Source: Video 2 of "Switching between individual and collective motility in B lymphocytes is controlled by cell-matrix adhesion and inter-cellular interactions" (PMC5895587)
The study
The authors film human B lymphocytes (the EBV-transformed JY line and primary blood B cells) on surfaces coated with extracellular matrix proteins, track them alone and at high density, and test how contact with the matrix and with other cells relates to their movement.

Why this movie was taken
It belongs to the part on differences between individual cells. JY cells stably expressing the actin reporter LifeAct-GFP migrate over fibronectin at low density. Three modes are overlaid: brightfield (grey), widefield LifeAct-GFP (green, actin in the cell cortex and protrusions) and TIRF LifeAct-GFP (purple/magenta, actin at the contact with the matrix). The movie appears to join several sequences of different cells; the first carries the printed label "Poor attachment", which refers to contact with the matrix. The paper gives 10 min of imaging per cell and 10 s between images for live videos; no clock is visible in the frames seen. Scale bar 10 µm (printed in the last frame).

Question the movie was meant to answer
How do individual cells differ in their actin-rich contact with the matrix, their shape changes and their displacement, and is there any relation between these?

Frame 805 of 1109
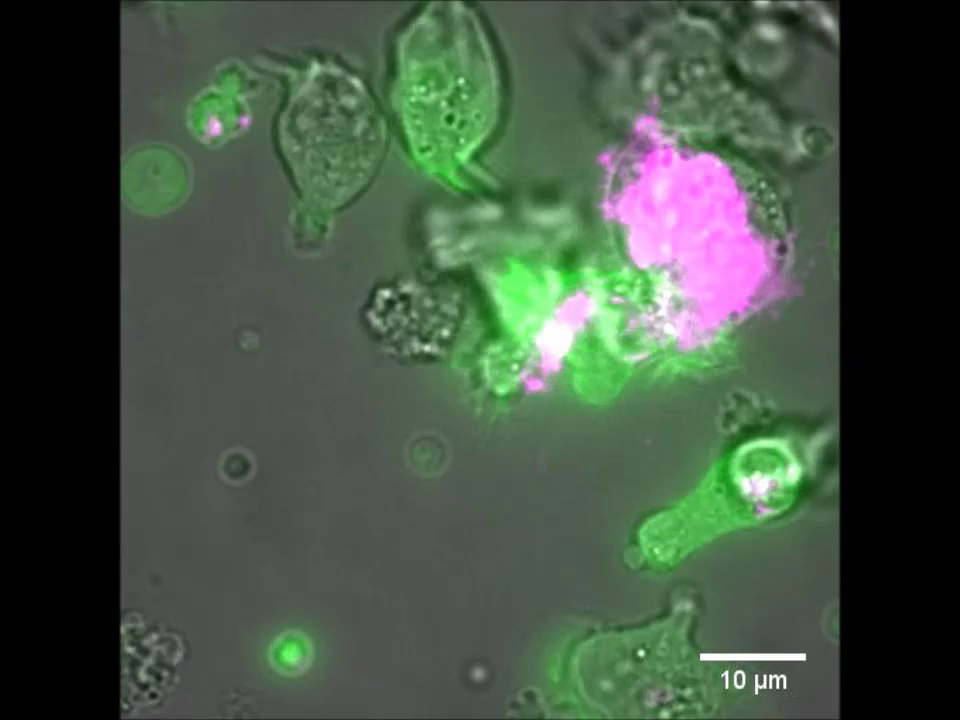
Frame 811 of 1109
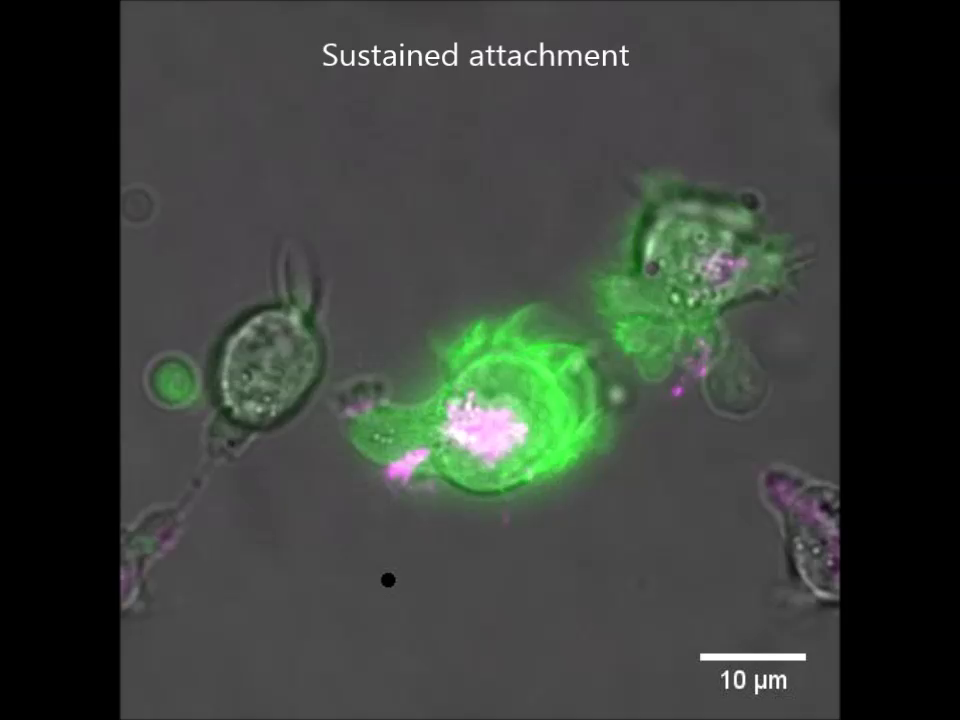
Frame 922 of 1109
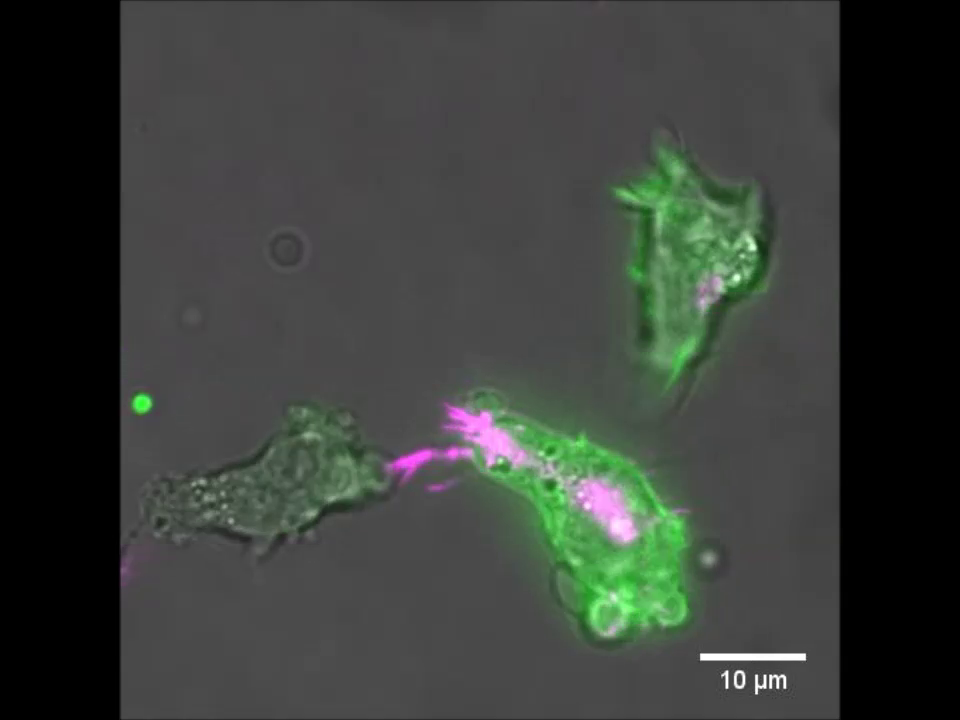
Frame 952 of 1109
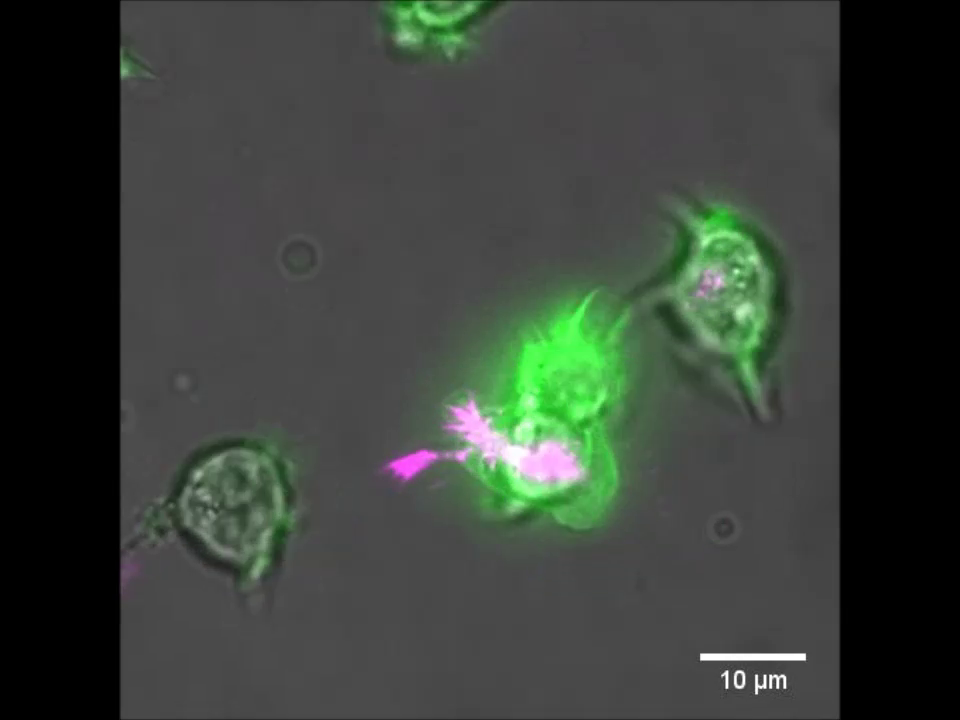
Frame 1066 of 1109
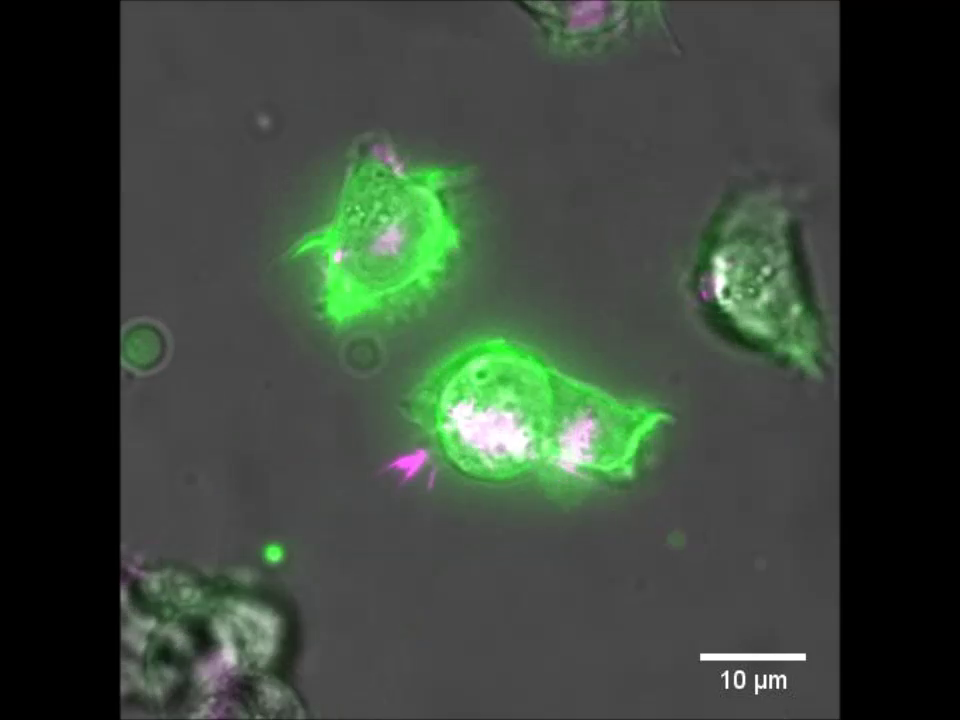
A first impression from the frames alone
The central cell's new protrusion grows toward an approaching neighbour, then both withdraw. The notes treat the central cell's repolarisation and the upper cell's approach separately. The upper cell extends a narrow protrusion toward the central cell (922-926). The central cell then abandons its old front and raises a spiky, TIRF-negative ruffle from its neck on the side facing that neighbour. By 951 fine spikes from the two cells nearly meet or touch. By 977 the upper cell has drawn back and the ruffle has become a tapered tip. The axis switch might therefore be triggered by a neighbour rather than being spontaneous, with retraction after contact. It is one event and true contact is not resolved.

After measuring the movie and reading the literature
Tethered B cell's front swings past a neighbour
In one event, a B cell pinned by its tail lost its lower front and raised a new one on its upper side just as a neighbour reached in, but the new front rose past the neighbour rather than at it and did not withdraw afterwards, and whether the neighbour caused it cannot be told.

What speaks against a firm answer comes first: this is one event in one cell pair, no image lacks a neighbour nearby, and cause cannot be tested from the movie.

A strongly attached JY cell is pinned by its tail while its body swings around it. The sequence has 60 distinct images, about 10 s apart. At 911-931 the upper neighbour sends a narrow process toward it. At 921 the central cell's lower front blebs and then shrinks, from 135 to 24 um2 by 945, while a spiky ruffle rises from the upper side of its neck, from a bump at 921 to 113 um2 at 961. The neighbour starts one or two images earlier, and the ruffle begins before any possible touch. The first reader's refutation test is not met.

Three parts of the claim fail. The ruffle grows at 93-107 degrees while the neighbour's body lies at 48-55, starts about 10 um from it, and the nearest shoulder stays smooth. One of the two cells withdraws: the central cell's upper front covers 94 um2 at 951 and still 124 at 1005. Contact is unresolved: green between the tips at 951 is no higher than at 965, when the cells are apart.

Is the neighbour the trigger? Of three reversals of this cell's axis, one starts with an approach. Against my reading, the other two swings pass through the neighbour's bearing, an earlier ruffle from the same neck grew with the neighbour 2-4 um away, and turning is +3.3 deg/image toward the neighbour when near and -0.6 when far. That difference lies within shifted controls (rho -0.19, 16% as extreme), in a test that finds simulated attraction only 57% of the time. Across the movie, 79 protrusion steps in 6 tracks show no bias to the nearest neighbour (mean cosine -0.01; 0.23 with 30% injected), though 4 of 6 tracks are weakly positive and pairs that merge are lost.

The best reading is spontaneous front switching by a tethered lymphocyte during an approach (about 50%, inferred). The neighbour's rounding may be contact-induced reorientation. The source paper already says that these cells collide through actin-rich protrusions, then retract or reorient, and names contact inhibition of locomotion; Fig 3E and Video 4 show encounters, Fig 4D stills under inhibitors, and Fig 2D this same cell without its neighbour being discussed. What is left as new is one coincidence in time with a poor match in direction. Interest is low.

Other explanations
1) Neighbour-triggered or attracted protrusion, about 25%. For: timing, and the near/far turning difference. Against: turn-versus-gap rho -0.19, 16% of shifts as extreme; mean offset from bearing 37 deg, 33 for shifted bearings; no angle bias. Neither test excludes it: the first detected simulated attraction in only 57% of runs; the second drops pairs whose masks merge, so it loses just those that meet, and its masks were not inspected image by image.
2) Contact-induced reorientation (contact inhibition of locomotion), about 15%. For: the neighbour rounds up at 945 just after overlap at 941 (1 event); the paper describes this class. Against for the central cell: the switch starts before touch, on the neighbour's side, and is kept.
3) Collapse or contraction of the old front frees actin for a new one: compatible with the best explanation, not separable.
4) Artefact, under 5%: the changes run over more than 10 distinct images; repeats only stretch time. Glow and halo affect the contact claim.

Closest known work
Nearest: PMC5895587 (opened, source): same cells, matrix and microscopy, collision through protrusions then retraction or reorientation. Left over: one case of a front raised before touch on a neighbour's side, cause unknown. PMC4761371 (opened in part): review of contact inhibition of locomotion, protrusion collapses at the contact and re-forms away from it; here the new front is on the neighbour's side and kept. PMC2276041 (opened in part): T cells in 3D matrix with 'rapid directional oscillations'; similar turning, different cell and setting. PMC2913244 and PMC7153896: search abstracts only; contact-dependent polarity in neural crest, quasi-periodic repolarisation on microlanes.

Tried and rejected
Simple green thresholds merged glow and neighbour; replaced by a marker watershed with neighbour centres set by eye. Those masks lose the thin neighbour tip at 921-925, leak at 815 and 1075, and jump to another cell at 1091-1105; the late images were not used. Turn-versus-gap test: nothing found, low power. Angle test over the main movie: nothing found, responds to injected signal. Mask contact at 941-961 rejected as halo. 'Poor attachment' cell (285-331) as a neighbour-free control rejected: a bright neighbour's protrusion lies beside it until about 305. Angle test in Video 4 not run: cells too crowded.

